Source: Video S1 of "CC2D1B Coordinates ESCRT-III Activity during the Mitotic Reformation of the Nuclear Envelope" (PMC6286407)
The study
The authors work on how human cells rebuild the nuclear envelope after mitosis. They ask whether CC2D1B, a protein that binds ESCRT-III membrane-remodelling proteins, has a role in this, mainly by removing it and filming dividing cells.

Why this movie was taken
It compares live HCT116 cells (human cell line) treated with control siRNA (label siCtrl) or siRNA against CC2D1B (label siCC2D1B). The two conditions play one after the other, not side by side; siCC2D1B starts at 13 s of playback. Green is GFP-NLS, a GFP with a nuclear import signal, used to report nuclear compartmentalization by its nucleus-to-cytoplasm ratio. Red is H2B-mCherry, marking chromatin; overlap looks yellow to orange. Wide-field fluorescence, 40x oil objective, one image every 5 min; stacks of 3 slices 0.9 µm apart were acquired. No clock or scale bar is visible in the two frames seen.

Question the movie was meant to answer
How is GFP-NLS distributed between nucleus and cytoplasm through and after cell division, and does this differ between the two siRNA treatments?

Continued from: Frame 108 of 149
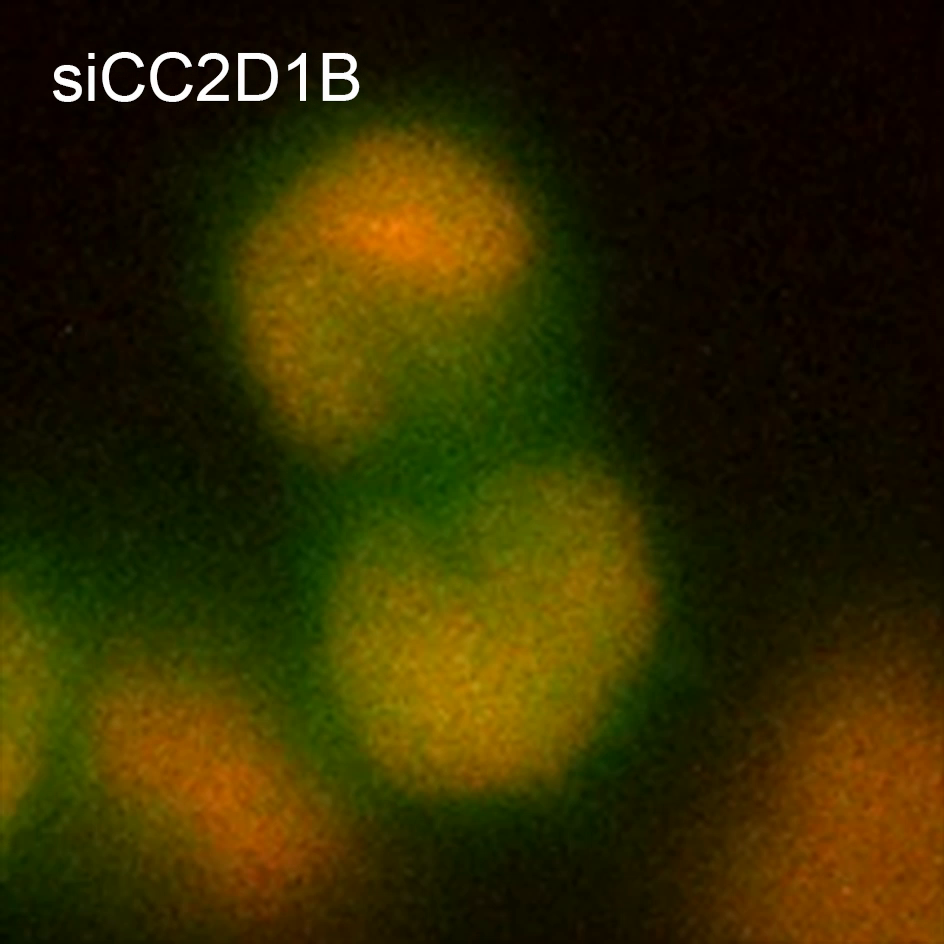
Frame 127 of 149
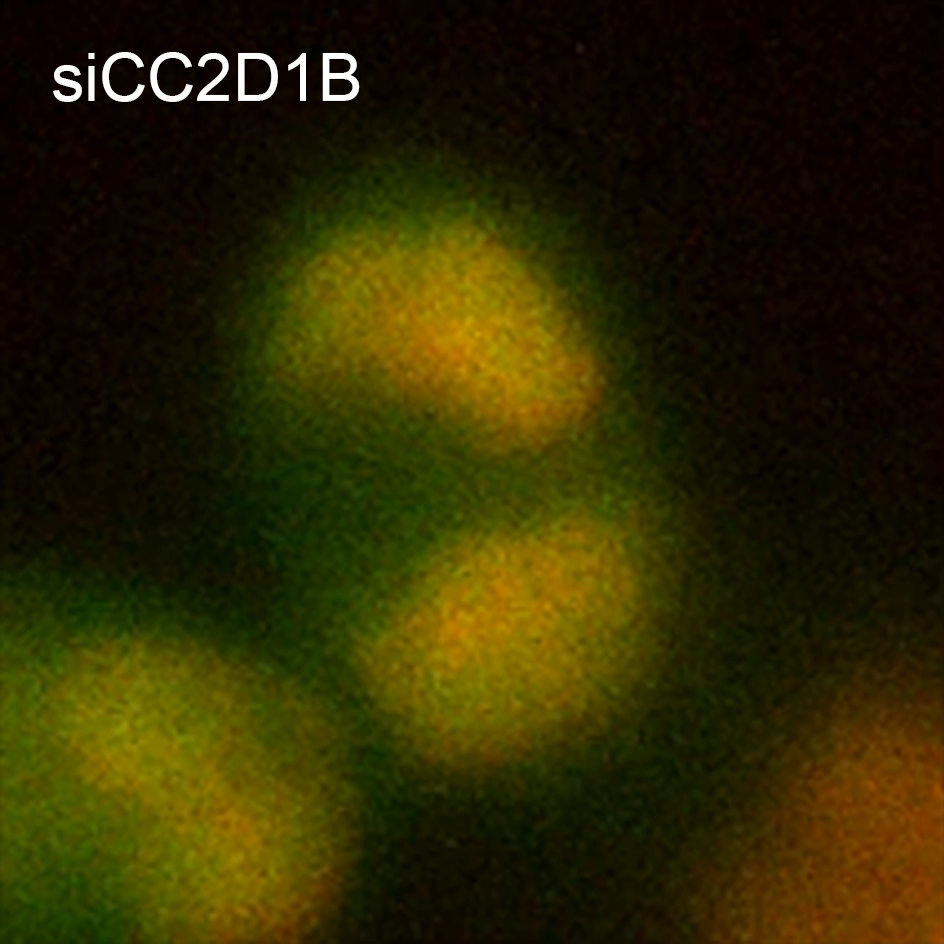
The CC2D1B-depleted daughters keep improving their compartmentalization, slowly, up to about 2.5 h after late anaphase if each movie frame is one time point. GFP-NLS rises relative to H2B-mCherry, most clearly in the crescent-shaped nucleus, so import outpaces leakage, which argues against large, permanently open holes. The haze between the nuclei hardly changes in total, but its composition does: H2B-mCherry now appears in it too, so much of it is out-of-focus light from the two nuclei, which have moved closer together. The part beyond that, the best estimate of cytoplasmic reporter, falls by about 40%.

On that estimate the nuclear signal passes twice the cytoplasmic one around frame 113, about 85 min after late anaphase, and approaches three times by now. The control passed the same marks at about 30 and 60 min, so recovery here is delayed rather than absent. In HeLa cells, depleting the ESCRT-III protein CHMP7 likewise lowers the GFP-NLS ratio 90 min after anaphase (PMC5069351).

The heart-shaped nucleus loses one lobe from view by frame 114, probably by folding or tilting, and becomes a smaller oval. Its sister opens from a crescent into a bean, its hollow still facing the shared cytoplasm, perhaps pressed by centrosomes and microtubules.

Beside them, a probable daughter of the neighbour that divided gains GFP-NLS over its chromatin only gradually, with its cytoplasm still bright. That fits delayed compartmentalization there too, but blur prevents a reliable ratio.

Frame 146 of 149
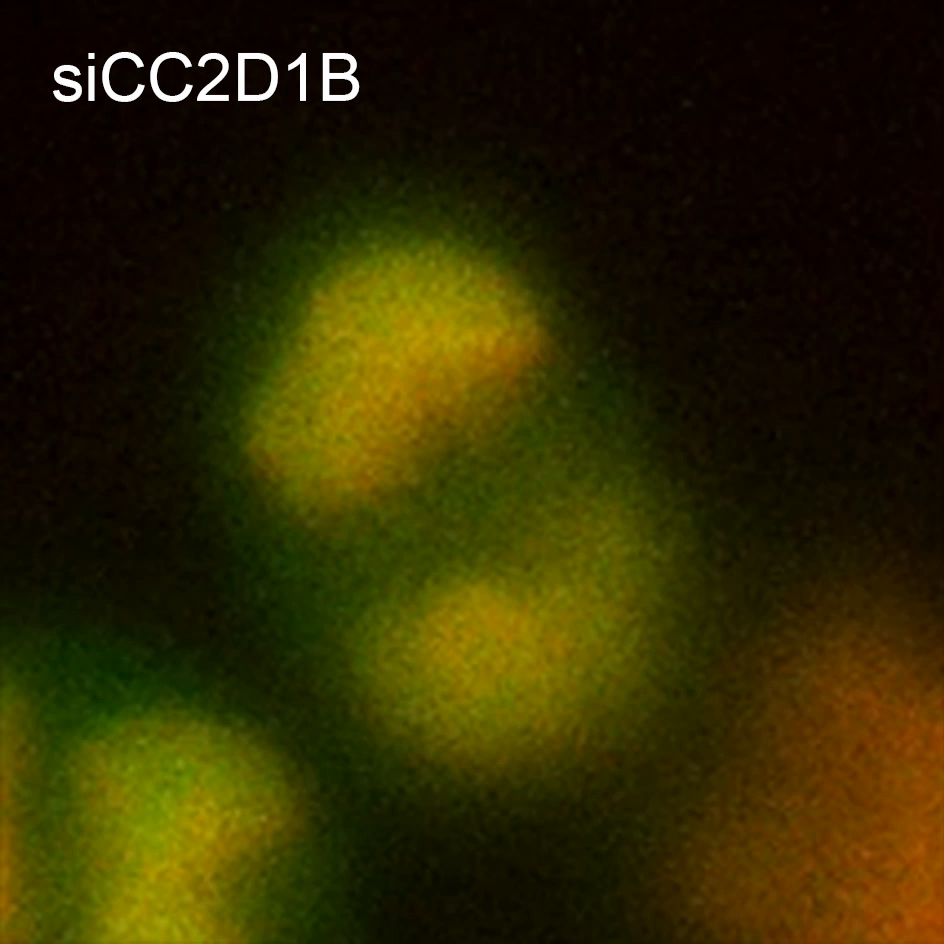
The CC2D1B-depleted daughters continue to strengthen their nuclear compartments about 4 h after late anaphase, if each movie frame is one time point. In the bean-shaped nucleus the reporter still gains slowly on H2B-mCherry, so import still outpaces leakage. The haze between the nuclei persists, but it carries H2B-mCherry as well, so most of it is probably out-of-focus nuclear light rather than escaped reporter. Allowing for that, the nuclear signal is now more than three times the cytoplasmic one, a level the control passed about 1 h after anaphase. A small residual leak cannot be excluded in such thick, rounded cells.

The bean-shaped nucleus turns, and its hollow side becomes an oblique, nearly straight edge. Its sister develops a brighter core beside a broad, dim lobe from about frame 130. H2B is weak there along with GFP-NLS, so the lobe is more likely a folded or out-of-focus part of the nucleus, perhaps the one lost from view earlier, than escaped reporter.

The neighbour's probable daughter now shows a distinct, notched nucleus against a dimmer cytoplasm. Its compartmentalization therefore seems to improve late rather than fail, though refocusing probably exaggerates the gain.

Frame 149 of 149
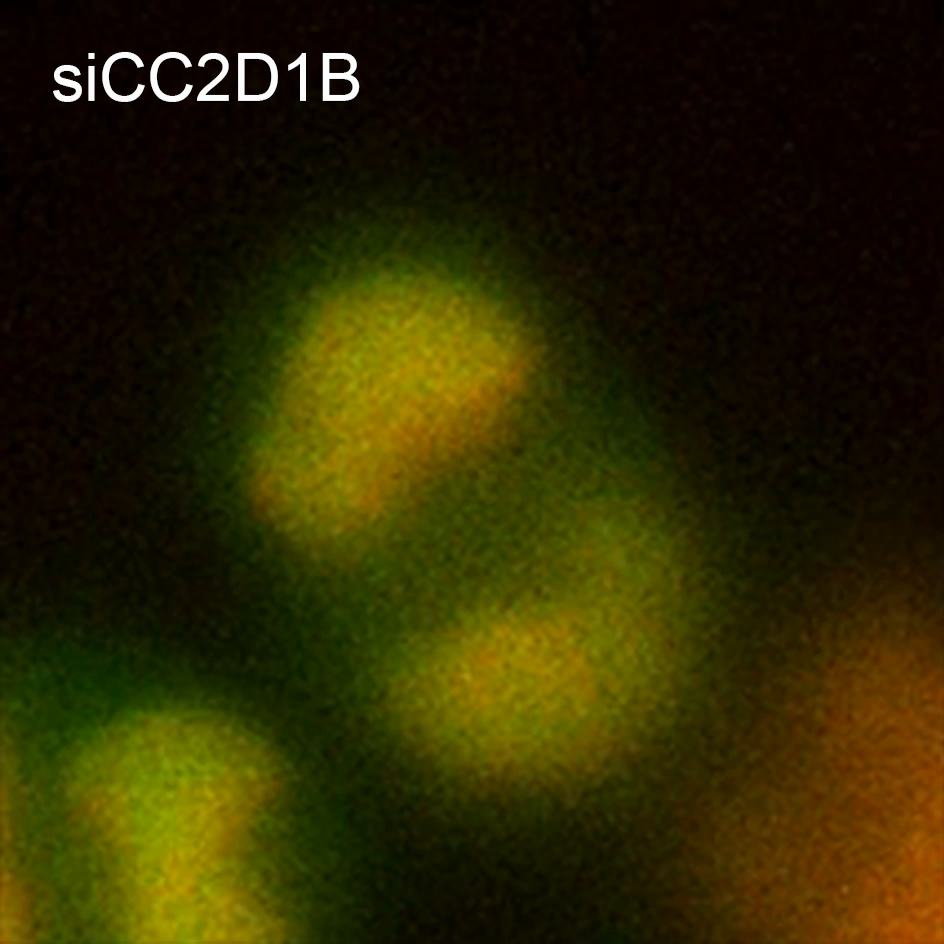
The CC2D1B-depleted daughters end the movie with GFP-NLS concentrated in their nuclei nearly 4.5 h after late anaphase, if each movie frame is one time point. The contrast changes little over these 15 min, so import and leakage look near balance. A haze remains between the nuclei, but most of it comes with H2B-mCherry and is probably out-of-focus nuclear light. Beyond that light, the nuclear signal is roughly three and a half to four times the cytoplasmic one, close to this cell's own level before division and to the control daughters'.

The daughter with the dim lobe now shows it as a curved arm continuous with the brighter core and containing both markers, which supports a folded or tilted nucleus over escaped reporter. The neighbour's probable daughter gains a second indentation, giving its nucleus a waist while GFP-NLS stays inside; cytoskeletal forces could produce this.

Overall, division proceeds without obvious impairment in both conditions, but the depleted daughters took several hours to rebuild a compartment that the control regained in about 1–1.5 h. That fits slow ESCRT-III-dependent resealing without CC2D1B, eventually completed or compensated; slower import would look the same. The single well-focused cell per condition and the thickness of the rounded depleted cells leave room for doubt, and ratios across many cells are needed.

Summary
Cells keep GFP-NLS nuclear by importing it through pores faster than it leaks out, which requires a largely sealed envelope. Times assume one movie frame per 5 min. The control cell held the reporter in its nucleus until frame 9, then opened its envelope by frame 11, aligned its chromosomes by frame 15 and separated them by frame 16. Its daughters resumed import by about frame 22, with a nuclear signal about twice the cytoplasmic one roughly 30 min after anaphase, three times at 1 h and four times by about 1.5 h. They kept a faint cytoplasm through frame 78, about 5 h, while their nuclei repeatedly bent without visible reporter loss.

The CC2D1B-depleted cell, starting at frame 79, opened its envelope by frame 90 and reached late anaphase by frame 96 without obvious segregation failure. Its daughters decondensed promptly, but the nuclear signal was only about 1.5 times the cytoplasmic one at frame 108, 1 h later. It passed twice near frame 113, approached three times by frame 127 and reached roughly three and a half to four times at frames 146–149, about 4–4.5 h after anaphase. From other work, ESCRT-III closes gaps in the re-forming envelope.

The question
In both conditions, GFP-NLS is nuclear in interphase, spreads through the cell during mitosis and returns to daughter nuclei. The difference lies in the speed of recovery: control daughters show a clean contrast within about 1 h (frames 22–28), whereas depleted daughters need several hours (frames 108–149). This fits delayed resealing, and the late recovery argues against permanent holes; slower import would look similar. In HeLa cells, losing the ESCRT-III protein CHMP7 also lowers the ratio 90 min after anaphase (PMC5069351). Blurrier neighbours agree: two control cells regain nuclear reporter soon after dividing (frames 5–12 and 22–26), and a daughter of the depleted neighbour does so slowly (frames 108–146). The ratios are estimates from compressed wide-field images. They allow for out-of-focus nuclear light, but there is one well-focused division per condition and the depleted cells stay rounder.

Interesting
Daughter nuclei in both conditions form notches facing their sister (frames 28 and 108). Centrosomes and microtubules might press there after division. I am confident of the notches, less so of the cause. Filming labelled centrosomes and microtubules, then briefly depolymerising microtubules, would test it.

The conspicuous haze between the depleted nuclei late in the movie (frames 127–149) also contains H2B-mCherry, which should not be in cytoplasm. Most of it is therefore probably out-of-focus light from folded or overlapping nuclei, whereas the haze at frames 102–108 carries little H2B and is mostly real cytoplasmic reporter. I am fairly confident. Confocal sections, or photobleaching the cytoplasm and following nuclear loss, would separate blur from a remaining leak.

Depleted daughters end with more GFP-NLS relative to H2B-mCherry inside their nuclei than control daughters (frames 75 and 149). This suggests higher reporter expression, although unequal H2B levels or display scaling could mimic it. I am moderately sure of the appearance, not its cause. Raw total-cell intensities and rescue with siRNA-resistant CC2D1B would show whether the delay remains after matching reporter levels.

